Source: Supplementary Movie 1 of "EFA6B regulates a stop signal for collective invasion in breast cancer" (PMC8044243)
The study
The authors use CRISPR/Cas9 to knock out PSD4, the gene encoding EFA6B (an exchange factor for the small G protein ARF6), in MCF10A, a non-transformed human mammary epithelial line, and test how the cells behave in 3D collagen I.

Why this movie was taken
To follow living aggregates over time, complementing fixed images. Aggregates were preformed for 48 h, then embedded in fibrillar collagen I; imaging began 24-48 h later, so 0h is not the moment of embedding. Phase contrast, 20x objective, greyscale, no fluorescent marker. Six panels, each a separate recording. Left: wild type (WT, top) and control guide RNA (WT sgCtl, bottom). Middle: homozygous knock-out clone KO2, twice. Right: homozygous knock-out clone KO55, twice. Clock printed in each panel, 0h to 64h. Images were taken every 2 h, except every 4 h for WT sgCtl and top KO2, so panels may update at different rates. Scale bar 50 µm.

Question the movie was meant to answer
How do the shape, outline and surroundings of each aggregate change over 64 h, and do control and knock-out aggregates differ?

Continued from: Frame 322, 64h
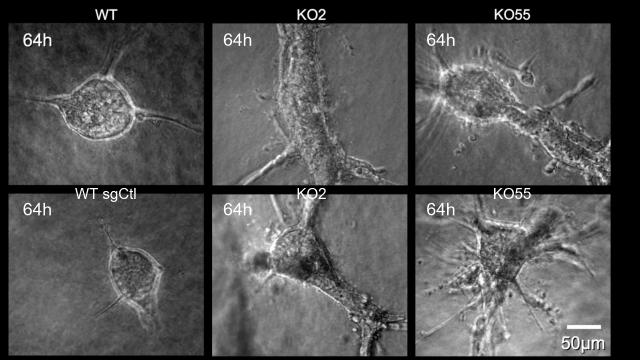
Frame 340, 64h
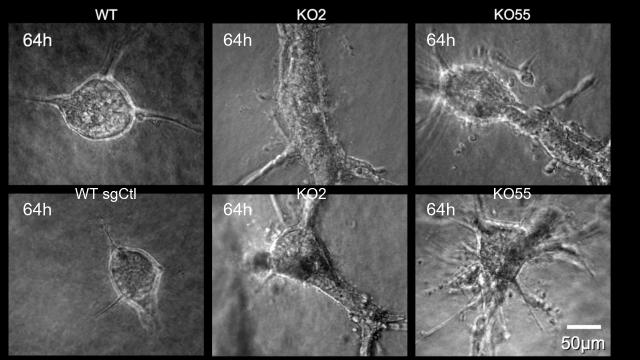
The aggregates show no further change: all six clocks stay at 64h and every process and strand is identical, so the movie is holding its last image. This stillness says nothing about whether the cells had stopped protruding or pulling.

The held image does show the endpoint. Wild type is drawn into corners where its thin processes leave a compact body, probably by traction, and sgCtl is a spindle with similar processes. The upper KO2 column, the upper KO55 arm and the lower KO2 strand are thick and reach the edge of their fields, so their full length and leading ends are unknown. Each of these aggregates also extends at another pole: the other end of the upper KO2 column, a blurred bundle opposite upper KO55's arm and a thick upper arm on lower KO2. Upper KO55's small teardrop body hangs on a process that reaches the aggregate, so no freely released cell is shown. Lower KO55 instead bears many radiating arms, some broad and blurred, so the knock-outs do not all take one form. Nuclear and junction markers would be needed to confirm that the strands are cells invading together.

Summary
MCF10A clusters balance two tendencies: junctional and cortical tension keeps cells together, while protrusions, probably integrin-anchored, grip and pull on collagen. At 0h the controls were smooth; knock-outs carried processes ranging from a small spur (lower KO2) to about 90 µm (upper KO55). Through 16h, knock-out processes grew, retracted and branched. Upper KO2 consolidated first: its upper process, about 15 µm wide at 4h, left the field by 12h, was about 40 µm wide by 20h, and with a lower strand turned the aggregate into a column from 40h. Upper KO55 thickened its main arm from about 28h and kept a blurred bundle at its opposite pole. Lower KO2 lagged: long arms at 16-20h and a thick strand by 48h, after a clock gap from 22h. Lower KO55 radiated many arms. Strands persisted although their tips collapsed and rebuilt, as in lower KO2 between 56h and 64h. Pieces that seemed to detach from upper KO55 vanished or were later seen joined to it. Controls also protruded and were pulled into corners, but repeatedly rounded up and never built a thick strand. EFA6B loss probably shifts cells from reversible probing to collective invasion, perhaps through ARF6-dependent trafficking, which was not measured.

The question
The movie answers this partly. The difference in shape is clear: controls stay compact, whereas knock-outs lose their rounded outline and extend strands or many arms. Compare 0h, 32h, 48h and 64h, when wild type is nearly round at 48h but cornered at 64h, while upper KO2 and upper KO55 are elongated throughout that interval. Protrusion itself does not separate the genotypes; thickening and persistence do. The surroundings are less clear, because collagen is not labelled and some lines could be fibres; lower KO2 also gains a textured boundary beside it by 48h, so its later strands may not reflect genotype alone. Collective invasion is likely but unproven without nuclei. Only six aggregates are shown, controls began smaller, and two independent clones help but no rescue is shown.

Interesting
First, controls enlarge without invading: wild type widens from about 50 to 90 µm and sgCtl from about 30 to 75 µm. Growth alone may therefore not trigger strands. I am fairly sure of the enlargement, less of its cause, since spreading or refocusing contributes. Counting nuclei, labelling dividing cells and matching starting sizes would test this.

Second, thin arms may lay tracks for later strands. Upper KO2's 4h upper process and upper KO55's 16h arm thicken in place, and lower KO2's 22h arm points the way its strand later runs. In other work MCF10A cells align collagen around their protrusions, and aligned fibres favour elongation (PMC3972096). Confidence is moderate for the first two, lower for lower KO2 because of its clock gap. Collagen reflection imaging with nuclear labels, plus laser cutting of early arms, would test it.

Third, wild type cycles between cornered (32h, 64h) and round (48h), and its left, right and upper processes at 56-64h stand close to where they stood at 36h. Controls may thus grip collagen, let go and re-use the same tracks. The cycling and the re-used sites are clear; their link to EFA6B is a guess. Traction microscopy, adhesion-lifetime imaging and re-expression of EFA6B, with or without exchange activity, would test it.

